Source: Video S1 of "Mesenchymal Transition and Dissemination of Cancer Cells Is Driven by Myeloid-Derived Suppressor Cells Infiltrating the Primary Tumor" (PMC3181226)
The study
The authors use a mouse model of melanoma, and cancer cell lines in culture, to ask whether a type of immune cell found in tumours, the granulocytic myeloid-derived suppressor cell (PMN-MDSC), affects the behaviour of cancer cells.

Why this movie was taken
It is the unstimulated control of a culture assay; companion movies show the same cell line with EGF or with PMN-MDSC added. NBT-II is a rat bladder carcinoma line, chosen as a reporter because its cells are known to change from an epithelial to a mesenchymal state in response to several stimuli. For the assay, cells were seeded sparsely and left for 4 days to form colonies. Here nothing is added. Single panel, transmitted-light DIC, grey; the cells carry a red nuclear label (histone H2B-mCherry), but no fluorescence is shown. The film covers 22 h in 264 frames, so about 5 min per frame if evenly spaced. No clock or scale bar is visible in the frames seen.

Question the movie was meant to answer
Without any added stimulus, what do the cells of a colony do over 22 h, in their shape, contacts with neighbours and movement?

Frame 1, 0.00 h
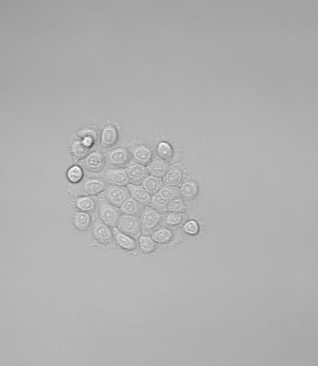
NBT-II bladder carcinoma cells keep an epithelial state when unstimulated: in epithelia generally, E-cadherin junctions coupled to cortical actin, along with desmosomes, hold neighbours together, while free-edge cells extend protrusions onto the substrate. From other work, EGF and similar signals can make this line loosen its junctions, spread and scatter as single cells. With nothing added, this film asks how much shape change, loosening and movement the colony shows by itself, the baseline for judging EGF or PMN-MDSC.

At the start the colony is a cohesive island of roughly 30 cells, probably grown from one or a few founders over the 4 days, with no cells scattered on the open substrate around it. Interior cells are flat and polygonal, meeting along thin, continuous borders, and their nuclei show clear nucleoli, as expected in interphase. Marginal cells are rounder and less tightly packed, with gaps at one corner, and they put out a short, fine fringe that could be filopodia, thin lamellae or retraction fibres. A few edge cells have rounded up and become refractile; the one on the left flank, with a band-like structure inside, is probably in mitosis, while others may simply be weakly attached. The small bright body wedged between two corner cells may be a dying cell. DIC does not show the junction proteins, so their state is inferred from shape.

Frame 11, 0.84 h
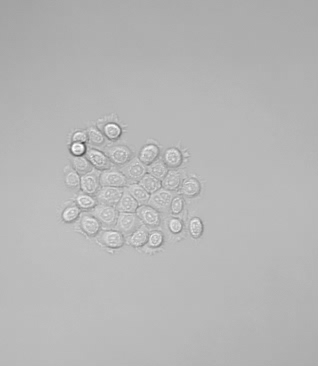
The colony adds a cell by division while staying in one piece. The rounded cell on the left flank was indeed in mitosis: it splits into two daughters by 0.25 h, along an axis roughly parallel to the colony edge, and both flatten back into the margin within about 10-20 min, probably as cortical tension falls and adhesions to the substrate re-form. By 0.59 h a cell at the upper left corner has rounded up and stays refractile, perhaps entering mitosis, though no chromosome plate is clear.

The bright body in that corner gives way by 0.17 h to a flat, wedge-shaped cell, so it was more likely a rounded cell respreading than a dying one.

Other marginal cells repeatedly round up and flatten, suggesting fluctuating contractility and adhesion. The lower right edge cell stretches out and a gap opens beside it, but it stays close by. Interior cells shift slightly and keep their tight polygonal borders, so this is edge remodelling without scattering.

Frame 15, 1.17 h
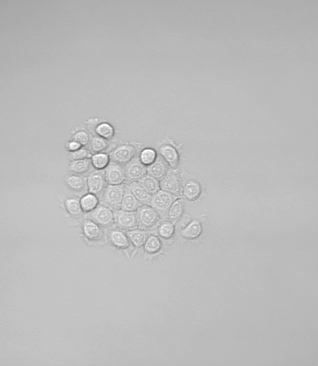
The colony gains another cell by division, again at its margin. The rounded upper left cell was in mitosis: a faint band crosses it at 0.84 h, probably the metaphase plate, and by 0.92 h it has cleaved into two daughters stacked roughly along the colony edge. The daughter nearer the flank cells flattens first, by about 1.1 h, while its sister stays refractile and only begins to spread at 1.17 h. Uneven re-adhesion to substrate and neighbours could explain the lag.

Three more cells round up meanwhile, one on the top edge, one just inside the new daughters and one on the left flank. They may be entering mitosis, but none shows a clear plate, so transient contraction remains possible.

The detached-looking lower right cell rounds, then spreads into a teardrop with a fine fringe, without moving away. Interior cells jostle slightly but keep continuous borders, so growth and edge remodelling still occur without scattering.

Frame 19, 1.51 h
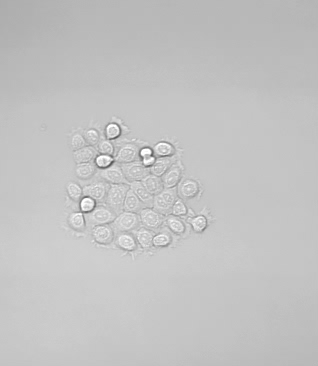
The colony is in a burst of proliferation: all three cells that rounded up in the last interval now prove to be mitotic, not transiently contracted. The top-edge cell shows a metaphase plate at 1.25 h and cleaves between 1.42 and 1.51 h. Its plate lay roughly along the margin, so the daughters separate across it, one outward and one inward, unlike the two earlier divisions. The left-flank cell and the cell inside the upper left corner show plate-like bands from 1.34 h but have not cleaved by 1.51 h; this is no longer than the top-edge cell held its plate, so they look simply a step behind it rather than delayed. The last refractile daughter of the previous division flattened by 1.25 h.

The lower right cell, until now separated by a gap, narrows and then sends a process toward the colony by 1.51 h, apparently meeting its neighbour. Contact looks reversible here, which argues against scattering. Interior borders remain continuous, while another corner cell rounds up without a clear plate.

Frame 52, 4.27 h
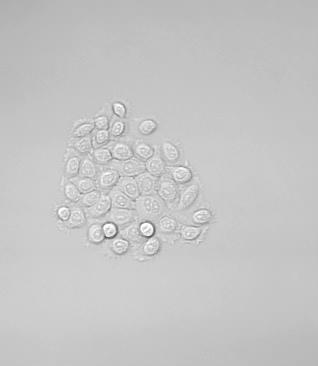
The colony keeps proliferating while its margin becomes more mobile. The two cells with plates at 1.51 h have cleaved by 1.59 h and their daughters are flat by 2.01 h. The rounded corner cell cleaves at 2.17 h; one daughter spreads at once while the other stays bright until about 2.6 h. A left-side cell just inside the margin, round by 2.84 h, cleaves at 3.10 h and leaves two small wedge-shaped cells at 3.35 h. Two more cells near the lower edge are round and refractile at 4.27 h with plate-like bands, so they are probably in metaphase. The colony now has roughly 40 cells.

The upper left corner first packs into a tight row, then pushes outward by about a cell diameter from about 3.0 h. One cell there separates at its body, though a lamella too thin for DIC could still bridge the gap. The lower right cell had lost its contact by 2.01 h, yet stays within about a cell's width. Interior cells keep their borders while shifting position, so junctions probably remodel without dissolving. A large interior cell appears binucleate throughout, perhaps from an earlier failed cytokinesis. This is local edge loosening, not colony-wide scattering.

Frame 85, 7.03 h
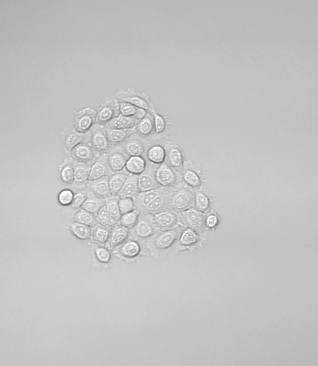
The colony keeps growing from within as well as at its edge. Both rounded lower-edge cells have divided by 4.68 h; at 5.19 h an upper interior cell and one near the right flank are caught in cytokinesis. Two rounded interior cells become a row of four compact daughters by 5.69 h. A cell near the left flank rounds from about 5.8 h and cleaves at 6.44 h, just as another interior cell rounds; that one leaves two smooth, angular daughters at 7.03 h. Daughters flatten back among their neighbours within roughly half an hour. Junctions probably persist through rounding, keeping both daughters in the sheet; in HeLa cells, mitosis weakens grip on the matrix but strengthens adhesion to neighbours (PMC10104879). The count reaches about 45-50, and three more cells are round.

The separated upper-edge cell rejoins by 4.68 h, so its loosening was reversible. From about 5.8 h some cells there become spindly, but by 7.03 h they curve along the margin in contact with others, suggesting edge tension or crawling along neighbours rather than mesenchymal conversion. The binucleate cell stays undivided, and no cell scatters.

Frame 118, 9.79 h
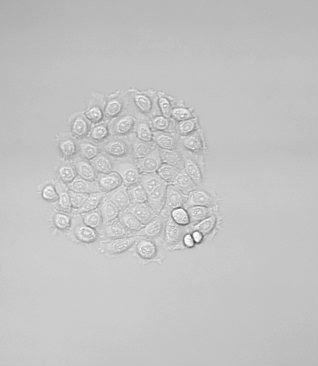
The colony keeps proliferating and rounds out its outline without shedding cells. All three cells that were round at 7.03 h divide: the larger upper interior cell at 7.19 h, the left-flank cell at 7.36 h and the second upper interior cell at 7.45 h, and the left-flank pair is flattened by 7.53 h. Further pairs appear on the right side at 8.37 h and the lower right edge at 9.79 h, and a rounded lower cell gives two compact daughters by 8.87 h. Another cell is refractile at 9.79 h, bringing the count to roughly 50-55.

The upper right margin loosens, then heals: a spindly cell lies along it at 7.95-8.37 h and an indentation opens below, but by 9.37 h compact cells crowd that shoulder, and by 9.79 h broad lamellae smooth the flank. Neighbours probably crawl in as new daughters add to the sheet. The spindle shape was therefore transient, weakening a mesenchymal reading. The presumed binucleate cell narrows but stays undivided; the faint line between its nuclei leaves open two tightly apposed cells.

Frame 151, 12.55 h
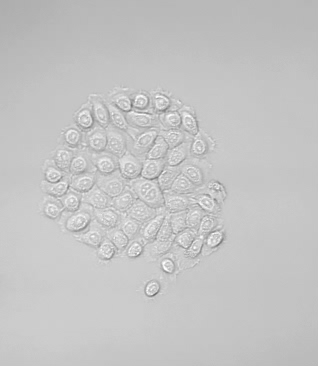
The colony keeps proliferating, but its lower right margin now loosens enough to let two cells leave. The rounded cell there has cleaved by 10.21 h. Two more are round at 10.71 h, the lower one with a clear metaphase plate; both have split by 11.21 h and their daughters have largely flattened by 12.05 h, bringing the count to about 55-60.

From 11.54 h a compact cell moves off the lower edge at one to one and a half cell diameters per half hour, and by 12.55 h it lies clear of the sheet. A second cell follows: it stays tied to the sheet by a drawn-out tail at 12.38 h, loses the tail by 12.46 h and then lies just off the margin. The leader stays oval and the follower is stretched only while its tail holds, so weak local adhesion plus crawling is a likelier explanation than full mesenchymal conversion.

A right-flank cell is stretched thin at 12.05 h; over the next half hour it recoils, beading at one end, into an irregular, knobbly cell at 12.55 h, so an adhesion probably gave way. Interior borders persist. One continuous outline now encloses both nuclei of the large cell, favouring true binucleation.

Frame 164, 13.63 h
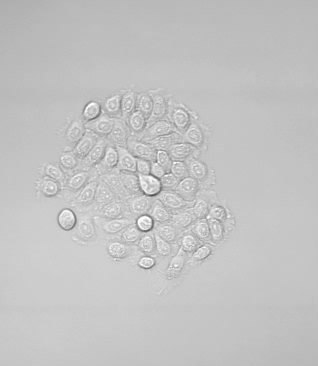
The colony draws its escaped cells back and sends its large binucleate cell into mitosis. The cell beyond the lower edge stays outside until 13.30 h, then crawls back about two cell diameters in 20 min to lie against the margin at 13.63 h. The second cell had already regained the edge by 13.05 h, so the earlier departures were reversible excursions rather than scattering.

The cell above the binucleate one rounds from 12.71 h and cleaves at 13.22 h, and its compact daughters are flattening by 13.63 h. The binucleate cell itself swells into a smooth dome by 13.05 h and loses both nuclear outlines together at 13.22 h, consistent with synchronous envelope breakdown. By 13.55-13.63 h a faint three-armed figure lies inside it, as a tripolar plate would, but it has not cleaved. Pooled centrosomes could cause this: in other cancer lines most induced binucleate cells enter mitosis, and some divide multipolarly (PMC3208627). Its point toward the new daughters suggests retained adhesion.

An interior cell and cells at the lower left and upper left edge also round up, probably for mitosis. A notch opens beside the lower left one. A granular lower right cell elongates over a long, fringed lamella, yet stays attached. The knobbly flank cell respreads with its nucleus visible, making death less likely.

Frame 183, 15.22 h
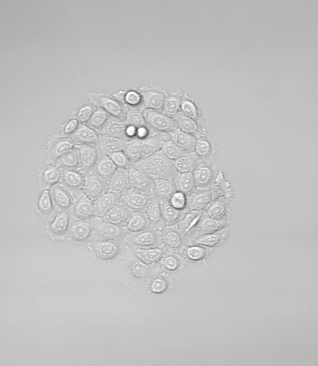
The colony resolves most of a mitotic wave, and its binucleate cell divides abnormally and becomes binucleate again. That cell cleaves into three refractile lobes at 13.72 h. Two of them merge from 13.89 h into a single large cell by 14.14 h, while the third stays apart as a small cell with its own nucleus. One furrow therefore held and another regressed, as extra centrosomes could cause, and by 15.22 h the large cell shows two apposed nuclei again.

Two neighbours behave similarly. The lower interior cell shows three lobes at 13.89 h but two by 13.97 h, and the upper left edge cell shows three at 14.14 h, two of which join by 14.22 h. Both end as two cells, so either a third furrow regressed or one lobe was a large bleb.

The lower left cell divides at 13.97 h, and its daughters help smooth that flank. Upper interior cells cleave by 14.72 and 15.14 h; a right interior cell shows a plate at 14.97 h and is still uncleaved, and a top-edge cell has rounded up.

The lower tip rearranges, leaving one compact, fringed cell just outside the sheet. Near the right flank a needle-like body with no visible nucleus, either a very thin cell or a drawn-out cell tail, lengthens to 14.81 h and then shortens. The colony stays cohesive.

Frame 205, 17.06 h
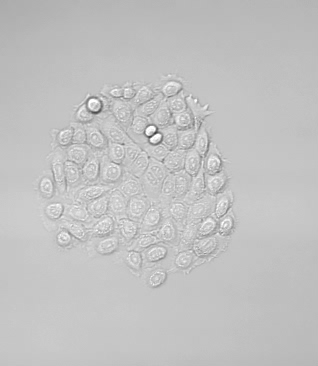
The colony keeps dividing and trading places at its margin without scattering. The right interior plate cell cleaves at 15.31 h and the upper interior daughters flatten side by side by 15.81 h. Another upper interior cell begins rounding by 16.48 h, is spherical at 16.73 h and has cleaved by 17.06 h. An upper left edge cell has rounded up, probably for mitosis.

The top-edge cell bulges into a triangle at 15.73 h and splits into three similar bright lobes at 15.81 h. After a knobbly phase these become three small cells in a row by 16.56 h, still distinct at 16.90 h. Three lasting bodies make tripolar division likelier than blebbing; here, unlike the binucleate cell, no furrow visibly regressed.

The large central cell keeps its two apposed nuclei throughout, confirming that it came out of its abnormal mitosis binucleate.

The needle-like body shrinks to a bright, nucleus-free drop by 15.56 h, is carried more than two cell diameters to the lower tip by 16.06 h, and vanishes beside the fringed tip cell at 16.14 h. No flattened cell appears there, so engulfment or loss of dead material is likelier than respreading.

A spiky lamella appears progressively higher along the right flank, suggesting crawling along neighbours. At the lower tip, a granular cell fans out a radial lamella, the outlying cell is absorbed by 16.48 h, and another, or the same one, then protrudes.

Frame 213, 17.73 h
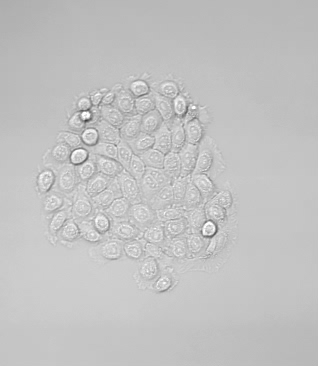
The colony continues to divide and again recovers a cell that had left its edge. The lower-tip cell moves out until a clear gap, roughly a cell diameter, separates it from the sheet at 17.40 h. By 17.65 h a marginal cell has advanced behind it, and at 17.73 h the two form a short peninsula with their fringes apparently touching. This reunion comes from the neighbour moving outward as well as the escapee turning back, so edge crawling and weak, re-formable contacts still explain it better than scattering.

The upper interior daughters flatten by 17.32 h, sharing a fresh border. The upper left mitotic cell has cleaved by then; one daughter spreads by 17.65 h while its sister stays bright and lobed, probably blebbing. Two left-side cells and one near the lower right flank round up, probably for mitosis.

At the upper right, the spiky lamella repeatedly retracts and respreads, suggesting unstable adhesion, while a broad, smoother lamella extends lower on that flank. The large central cell keeps its apposed nuclei.

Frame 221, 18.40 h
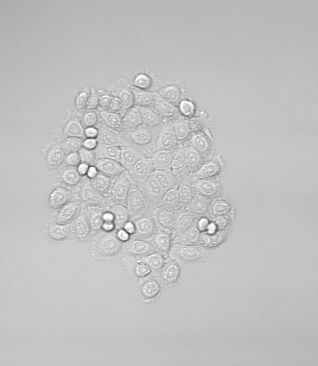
The colony goes through a tight cluster of divisions, adding six cells while its sheet stays joined. The three cells already round at 17.73 h prove mitotic. A third left-side cell and two lower-left neighbours also round up, and plates are visible in several by 18.15 h. One left-side cell cleaves at 18.15 h, and the other five follow by 18.40 h. The late-rounding left-side cell goes from round to split in roughly half an hour, and the first daughters are already flattening by 18.40 h. Close neighbours dividing together may be relatives with still-aligned cell cycles.

The lobed upper left daughter smooths and spreads by about 18.1 h, supporting transient blebbing rather than death. A nearby corner cell rounds up beyond the edge, then elongates and rejoins its row.

The lower-tip peninsula lengthens: its leading cell moves outward, then others fill in behind. The broad lower right lamella largely retracts, so edge spreading remains reversible. Two upper-edge cells are now round, perhaps entering mitosis, and the central binucleate cell stays undivided.

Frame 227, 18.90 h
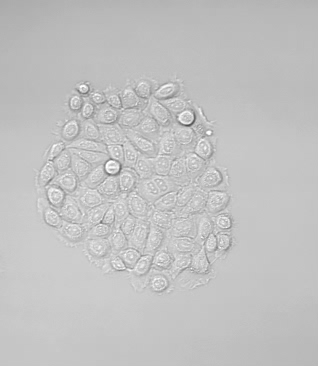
The colony folds its new daughters back into the sheet and pulls its lower tip in. The upper left-side pair loses its roundness by about 18.57 h and lies as thin wedges among neighbours by 18.90 h. The upper daughter of one lower-left pair stays refractile until 18.74 h, again suggesting that sisters re-adhere at different rates.

A flat left interior cell starts rounding at 18.57 h, is spherical by 18.65 h and shows a plate at 18.82 h, so it reaches probable metaphase in roughly 15 min. Of the two round upper-edge cells, one slides along the margin and flattens undivided, so my mitotic suggestion was wrong for it. The other is now a smooth sphere and may be in early mitosis.

The lower peninsula shortens as cells fill in around it, while a broad lamella re-extends on the lower right. An upper interior cell becomes spindle-shaped within the sheet, probably squeezed or pulled by neighbours. The small bright body at the upper right flank could be a bleb, retracting lamella or cell fragment. The binucleate cell is unchanged.

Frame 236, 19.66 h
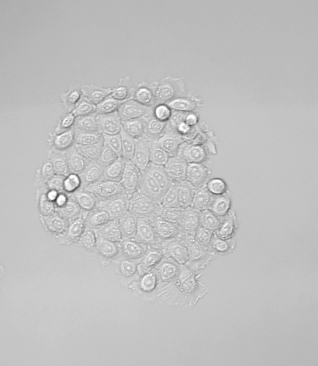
The colony completes another round of divisions and returns the first daughters to the sheet. The left interior cell goes from its plate at 18.82 h to cleavage by 19.16 h. Its bright daughters are wedge-shaped by 19.41 h and nearly flat by 19.57 h, with tight borders. The upper right sphere also proves mitotic, splitting by 19.41 h. One daughter stays lobed, probably blebbing while its cortical tension is uneven.

On the left flank, a cell already rounding at 18.90 h cleaves by 19.57 h. Its neighbour, spherical by 19.41 h, is elongated and beginning to pinch at 19.66 h, probably in late anaphase. Round cells at the upper right and right flank probably follow.

The spindle-shaped upper interior cell broadens again by 19.41 h, so neighbour forces explain it better than mesenchymal conversion. At the lower right, a granular edge cell spreads a fan-like lamella whose radial ribs may be actin bundles or membrane folds, yet stays attached. The binucleate cell remains undivided.

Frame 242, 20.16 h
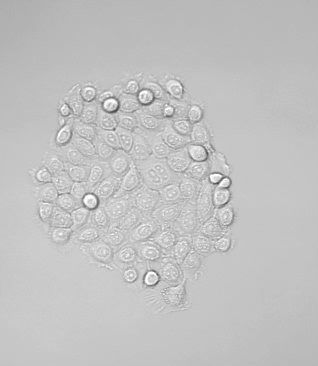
The colony keeps up its dense run of divisions, with new cells rounding as earlier daughters rejoin the sheet. The pinching left-flank cell completes cleavage by 19.74 h, and both left-flank pairs are wedges by 19.83 h. The flat cell beside them becomes spherical by 19.91 h, in roughly 15 min, but has not cleaved. The upper right sphere splits by 19.83 h; one daughter is flat by about 20.08 h while its sister stays small and lobed. The right-flank sphere cleaves between 19.99 and 20.08 h. The earlier lobed upper right daughter smooths and spreads by 19.91 h, again favouring transient blebbing over death.

Two cells near the top edge, one near the upper right flank and one at the lower tip round up, probably for mitosis. At the lower right, the granular cell shifts outward and its fan narrows, leaving ribs that now look more like retraction fibres or folds; it still appears tethered to the sheet. The binucleate cell stays undivided, and no cell scatters.

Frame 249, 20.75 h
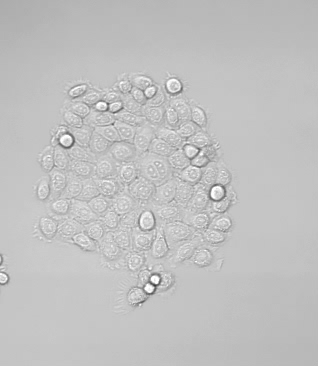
The colony completes five more divisions, both inside the sheet and at its edge. The left interior sphere cleaves by 20.24 h, about 20 min after becoming spherical, and its daughters have largely flattened by 20.58 h. Both cells near the top edge split by 20.41 h, the upper right cell by 20.58 h after showing a plate, and the lower-tip sphere by 20.66 h. The upper right daughters are already wedges, whereas one top-edge pair stays refractile, so re-adhesion again varies. Right-flank and left-flank cells are now spherical and a lower interior cell is rounding, all probably for mitosis. The top-right edge cell is also round but still shows a nucleus with a nucleolus, so it is loosely spread or not yet in mitosis.

The granular tip cell shifts around the dividing cell, keeping its fringe, and the tip becomes a small cluster on a narrow neck, still apparently joined to the sheet. The small lobed upper right daughter spreads, and the binucleate cell remains undivided.

Two round cells enter from outside the field on the left; they did not leave this colony, and probably come from a neighbouring one or are loosely attached.

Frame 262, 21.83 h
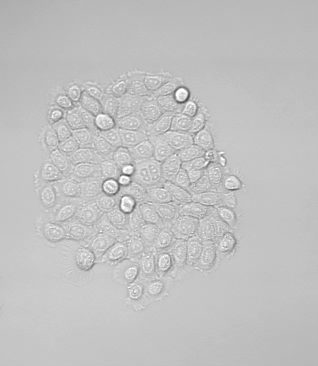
The colony nears the end of the film still dividing and still cohesive. Left-flank and right-flank spheres cleave by 20.91 h; the lower interior cell shows a plate at 21.08 h and splits by 21.25 h, and a right interior cell follows by 21.50 h. Beside the unchanged binucleate cell, one cell goes from plate at 21.50 h to cleavage by 21.83 h, while two neighbours are round with plate-like bands. The top-right edge cell has been round for more than an hour but kept a clear nucleus until 21.50 h; it becomes a tight, refractile sphere without one by 21.58-21.67 h, so it has only just entered mitosis after a spell of loose attachment.

The lower-tip cluster appears separated from the sheet around 20.91-21.08 h, then reconnects. Its granular cell crawls up against the lower left margin, fringe intact. At the right flank, a granular cell throws out thin, nucleus-free lamellae that fold back into bright slivers, most clearly at 21.67-21.83 h, so the slivers look like retracting lamella, not dying cells.

The colony has grown from just over 30 to roughly 90 cells, with reversible edge excursions but no sustained scattering or spindle conversion: an epithelial baseline for EGF or PMN-MDSC.

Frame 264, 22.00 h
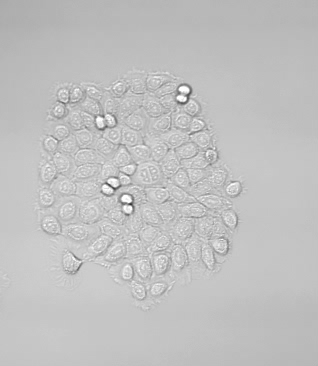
The colony finishes the film with four more divisions, all inside an intact sheet or along its margin. Next to the binucleate cell, the lower round cell cleaves by 21.92 h. Its neighbour shows a plate at 21.83 h, elongates, and is two daughters by 22.00 h, so anaphase and furrowing take only about 10 min. The upper left interior sphere also splits by 22.00 h. So does the top-right edge cell, about half an hour after its nucleus disappeared: its mitosis was of ordinary length, and the long rounding before it happened while its nucleus was still intact. The pair that cleaved at 21.83 h is already wedging between neighbours.

The granular cell pulls outward again into a teardrop, fringe facing the open substrate, joined to the margin by a thin strand. Whether it would detach is unknown. At the right flank, the bright sliver folds up against the compact knobbly cell at 21.92 h and is gone by 22.00 h, which favours lamella retraction over death. The binucleate cell is unchanged and interior borders persist, so the unstimulated colony, now about 95 cells, stays epithelial and cohesive.

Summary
NBT-II bladder carcinoma cells grow here as one cohesive epithelial sheet. Interior cells share continuous, polygonal borders, presumably held by cadherin junctions and desmosomes that DIC cannot show, while marginal cells extend fringes and lamellae onto the substrate. Cells round up, form a metaphase plate, cleave and flatten back among neighbours, often within an hour. Divisions lay at the margin or about one cell inside it for the first hours, then also filled the interior (clear by 5.19 h). About 60 divisions are visible, 26 of them in the last four hours. The colony grew from about 32 to about 95 cells, a doubling time near 14 h, while its area rose about 2.6-fold.

The margin stayed mobile. An upper-edge cell separated by 4.27 h and rejoined by 4.68 h; two lower-edge cells left and returned at 11.54-13.63 h, and another at 17.40-17.73 h. Spindly cells broadened again at 7.95-9.79 h and 18.90-19.41 h. At 22.00 h a teardrop-shaped cell remained tethered by a thin strand.

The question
Without added stimulus, the colony's cells mostly stay epithelial: they divide, keep their neighbours close, and shuffle position without scattering. Shape changes come mainly from mitosis and local pulling or squeezing. Contacts loosen at the margin but usually re-form, and movement there is short-range and mostly reversible. The comparison of 0.00, 7.03, 15.22, 19.66 and 22.00 h shows this best, with 12.55-13.63 h showing an escape and return. In the companion EGF movie, by contrast, cells inside the colony become spaced apart.

The movie answers clearly for shape, cohesion and movement in this colony. It answers only partly for epithelial state, because no junctional or mesenchymal markers are shown, one colony is filmed, and the teardrop cell's fate is unknown.

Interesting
1. A large binucleate cell lost both nuclear outlines at 13.22 h and split into three lobes at 13.72 h. Two lobes merged again by 14.14 h into a cell with two nuclei, and the third became a small separate cell. A top-edge cell split three ways at 15.81 h and left three small cells; two others briefly showed three lobes before settling as two. Partly failed multipolar division could keep producing polyploid and aneuploid cells. The binucleate sequence is clear and the top-edge case fairly so; in the other two, blebbing is possible. The H2B-mCherry channel, with centrosome labelling and DNA content, would test this.

2. Neighbours sometimes divided together, notably six cells by 18.40 h. They may be relatives with aligned cycles, or respond to shared local cues, but a burst of six in 15-20 min arises about one time in nine by chance in a colony growing at this rate. My confidence is low. Lineage tracking with a FUCCI reporter and a spatial randomisation test would separate these.

3. Edge cells crossed gaps and rejoined, sometimes because a neighbour advanced too. This suggests weak local adhesion with retained ability to rebuild junctions, rather than a partial mesenchymal change. The reunions are clear; the mechanism is uncertain. Live E-cadherin and vimentin reporters, plus E-cadherin blocking, would test it.

